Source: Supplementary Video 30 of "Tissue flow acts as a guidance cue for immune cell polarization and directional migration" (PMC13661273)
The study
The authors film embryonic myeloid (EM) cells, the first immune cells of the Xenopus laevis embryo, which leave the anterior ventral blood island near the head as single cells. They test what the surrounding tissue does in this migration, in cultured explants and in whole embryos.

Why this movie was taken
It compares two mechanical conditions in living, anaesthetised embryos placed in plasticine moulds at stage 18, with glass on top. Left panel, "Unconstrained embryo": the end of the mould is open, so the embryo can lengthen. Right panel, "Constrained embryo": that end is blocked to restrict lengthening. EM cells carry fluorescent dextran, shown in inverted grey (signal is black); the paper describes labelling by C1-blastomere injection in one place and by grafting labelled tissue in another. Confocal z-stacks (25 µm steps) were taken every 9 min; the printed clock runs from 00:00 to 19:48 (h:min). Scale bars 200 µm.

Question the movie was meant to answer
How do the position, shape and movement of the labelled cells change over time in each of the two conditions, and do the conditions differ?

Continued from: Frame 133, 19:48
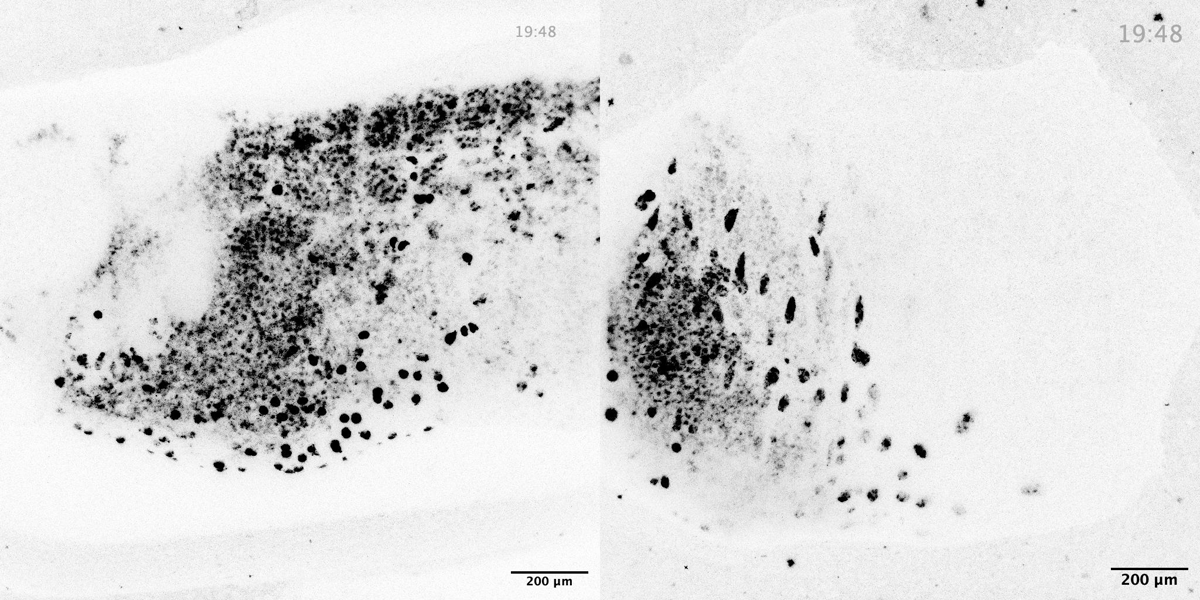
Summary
Embryonic myeloid cells must leave a compact anterior ventral source and cross a flank that is itself moving, so their spread combines crawling with transport by tissue. In the free embryo, the labelled population is dense at 00:00; by 02:33 the axis has begun to lengthen and the labelled sheet has swept dorsally, by up to about 200 µm at its edge. Separate, irregular cells are released by 05:06. Between then and 07:39, the leader covers about 350 µm, roughly 200 µm of it beyond tissue drift. Tissue movement dominates from about 12:45, partly in sudden lurches (14:15-14:24 and 15:00-15:27), carrying rounded flank cells and the somite-like band toward the open end, then slows after 15:54. Many labelled cells are round by then, and some switch back to irregular shapes.

In the constrained embryo, the tissue moves far less. Elongated parallel cells appear from 03:27 and migrate dorsally: one travels about 350 µm between 05:06 and 19:48, roughly 200 µm more than its tissue, gaining most of that lead before 12:45. Spread toward the blocked end is different. A branched pioneer breaks away by 07:39, but then nearly stalls, gaining only about 50 µm from 12:45 to 19:48. Dextran marks descent, so not every labelled cell need be myeloid.

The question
The movie answers partly. The conditions differ clearly in position: separate cells cross the free flank at 05:06 and 12:45, and some leave view by 17:51, whereas the confined flank toward the blocked end is still empty at 19:48. They also differ in shape: many free cells become round, while many confined cells are elongated and parallel (12:45 to 19:48), with only a few round ones. Movement differs in direction more than in presence: free cells advance toward the open end by crawling plus drift, while confined cells crawl mainly dorsally, then slow. Dorsal spread is not abnormal in itself, because in the control embryo of Supplementary Video 28 cells from a labelled graft spread both dorsally and along the axis; what confinement lacks is the axial part. The cause remains open, because confinement removes tissue transport and probably changes stress, stiffness and guidance together. One embryo per condition, unequal starting label and uncertain cell identity also limit the comparison.

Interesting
Confined cells lie parallel and dorsoventrally, across the blocked axis, and this is also the direction in which they travel from 03:27 onward. They may be polarised cells channelled by grooves or boundaries in the tissue, or cells for which the axial route is closed. The alignment and the dorsal travel are clear; their cause is a guess. Imaging fibronectin, tissue boundaries and membrane-labelled cells, then cutting the tissue to release stress, would test it.

Rounded, strongly labelled cells accumulate in the free embryo, especially along the ventral edge (12:45 to 19:48). Some probably divide and some reversibly change shape; others could be another lineage or phagocytes loaded with label. In Supplementary Video 31, sparse labelled cells that had been migrating and elongated also end round and bright, which favours a late state of EM cells. I am confident of the rounding and moderately so of identity. A myeloid reporter with histone and membrane markers would separate mitosis, engulfment and poor adhesion.

The confined pioneer stretches and branches from 07:39 to 12:45 but barely travels, although its neighbours are still moving dorsally. Protrusion therefore seems uncoupled from translocation in this place or direction. Weak traction, resistance ahead or missing guidance could explain it; I am moderately sure, from one cell. Imaging actin and adhesions, or unblocking the mould midway to see whether travel resumes, would test this.

